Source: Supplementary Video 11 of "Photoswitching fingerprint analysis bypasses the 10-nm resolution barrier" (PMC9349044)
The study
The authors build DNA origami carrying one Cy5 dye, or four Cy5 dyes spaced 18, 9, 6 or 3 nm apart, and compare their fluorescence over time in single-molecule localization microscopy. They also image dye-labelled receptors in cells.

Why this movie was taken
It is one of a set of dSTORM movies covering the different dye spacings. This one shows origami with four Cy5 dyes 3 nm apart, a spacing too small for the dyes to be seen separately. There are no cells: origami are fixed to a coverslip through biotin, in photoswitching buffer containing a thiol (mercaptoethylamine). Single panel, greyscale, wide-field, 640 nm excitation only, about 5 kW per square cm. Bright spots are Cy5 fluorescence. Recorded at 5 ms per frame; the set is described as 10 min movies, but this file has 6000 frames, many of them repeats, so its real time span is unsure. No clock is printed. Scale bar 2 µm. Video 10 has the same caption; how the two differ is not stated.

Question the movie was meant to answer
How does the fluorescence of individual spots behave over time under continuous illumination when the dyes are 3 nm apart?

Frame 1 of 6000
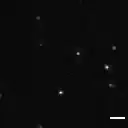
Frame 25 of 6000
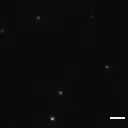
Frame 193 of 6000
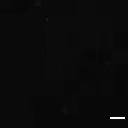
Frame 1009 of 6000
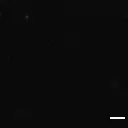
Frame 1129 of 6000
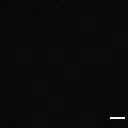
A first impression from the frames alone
The brightest cluster returns for thousands of frames but never regains its first brightness. Seen: this site is the brightest at frame 1, relights at under half brightness by frame 25, and returns near 451, 531, 1171 and later up to 5861, within about 0.1 µm and never above about 40% of the start. Established: the thiol dark form of Cy5 is recoverable, so darkness is not proof of bleaching. Inference: early bleaching probably removed several dyes, and one or two survivors, now with fewer close partners, blink like an isolated dye. One spot would then pass from a coupled to an uncoupled regime within one recording. A shorter on-time per exposure could also lower the brightness.

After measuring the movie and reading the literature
Dye cluster fades, then blinks weakly for long
A spot carrying four crowded dyes is bright at the start and later returns only as rare, weaker flashes at the same place, a course the source paper already shows on similar spots and explains by crowded dyes burning out early.

Four Cy5 dyes held 3 nm apart do not behave as four separate lamps. An excited dye can pass energy to dark neighbours and switch them back on, so the group flickers fast and uses up its switching cycles early (established by the source paper). The first reader proposed that one spot here shows the whole course: bright while crowded, then a weak long-lived remnant.

The tests that would prove this, lifetime, photon counts against single dyes and bleaching steps, cannot be run on this file. A count also limits the claim. Among early spots that return after frame 451, every late event stays below the first in 5 of 6 in this movie but in only 4 of 9 in the other 3 nm movie; the strict form, below 40%, holds in 2 of 6 and 2 of 9. It holds in 1 of 26 at 6 nm and 0 of 30 at wider spacing or single dye, mostly 9 nm.

At the named spot the remnant is real. It reappears from frame 21 to frame 5861, about 57 nm rms from its start with almost no mean offset, which supports one diffraction-limited site but could not exclude a neighbour tens of nanometres away. All 8 sampled events from frame 451 on are at most 32% of frame 1; frame 21 is about half. A neighbour is brighter in frame 1 once summed, and only one frame in ten of a compressed file was sampled.

Across this movie early sites are about twice as bright as late ones (p=0.0014), but the other 3 nm movie shows no significant dimming per site (p=0.25). What repeats better is the fall in number of spots: about 50-fold in both 3 nm movies, 10-fold at 6 nm, twofold or so otherwise.

Early dye loss with uncoupled survivors is the likeliest cause, but inferred. Several dyes being on together at the start would also raise the first brightness, and compression may weaken isolated blinks. Less quenching late should work the other way, and the paper's own lifetime trace has a later burst above its start.

The source paper has already done the decisive experiment. In Fig. 2j one 3 nm origami goes from 0.66 to 1.25 to 1.77 ns, close to the single-dye 1.8 ns. Supplementary Fig. 11 attributes the rise to stepwise photobleaching. Fig. 2e, Extended Data Fig. 5 and Supplementary Fig. 8 show bright starts followed by sparse, mostly lower blinks, absent from single-dye traces in Supplementary Fig. 4. A modelling paper, PMC13197066, restates it. The finding is ordinary here.

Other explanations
(a) Several dyes on at once at the start, later one at a time because the rest sit in the recoverable thiol dark state, no bleaching needed: about 18% as the main cause; it probably contributes. FOR: the paper says all dyes start on. AGAINST: activity falls about 50-fold and does not recover.
(b) On-time shorter than the 5 ms exposure, or isolated blinks flattened by video compression: about 14%. FOR: isolated events, blocky background and identical frames; this movie and V10 have the darkest, most compressed late parts. AGAINST: 9 nm V8 does not dim, but its background is coded differently, so this is not a clean control.
(c) Selection: the brightest pixel of frame 1 must tend to look dimmer later. It contributes to the single-site claim: across sites with 4 or more detections the first event is the brightest in 23% (V11) and 13% (V10). It does not explain the fall in number of spots.
(d) A neighbouring origami supplies the late blinks: about 3%. Mean offset is below 0.03 px, but the 57 nm scatter cannot exclude an origami tens of nm away.

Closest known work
PMC9349044 (opened; the source paper): same 3 nm Cy5 origami, same loss of coupling within one trace, shown by lifetime; differs only in using confocal traces rather than this spot.
PMC13197066 (opened at search passages; modelling follow-up, 2026): close fluorophores 'displayed early photobleaching, reducing the effects on blinking behavior and fluorescence lifetime with increasing observation time', citing Fig. 2J. Same idea, simulated; no analysis of this movie seen in the passages read.
PMC9921631 (not opened, abstract only): fluorophore counting from switching statistics with Alexa 647; a different question.
Left as new: only that one wide-field spot is consistent with the published course.

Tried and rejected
Brightest-first as a general rule: rejected (5 of 6 returning sites here but 4 of 9 in V10). Dimming as a property of both 3 nm movies: narrowed, because one value per site gives p=0.25 in V10. Chance overlap of origami: rejected at the scale of one spot width. Frame 1 as two overlapping molecules: its spot is not wider than later ones (sigma 0.70/0.96 px against 0.97/1.09 at frame 21), so no support, but not excluded. Off-time and on-time against the reference: not attempted, only every 10th frame is available and real time per frame is unknown. Absolute brightness against the reference: not possible, display scales differ. Detections in V6 and V7 include weak background maxima, so only spots above a fixed filtered signal of 15 were used. The scripts of checks stopped with errors partway; they were redone in checks.

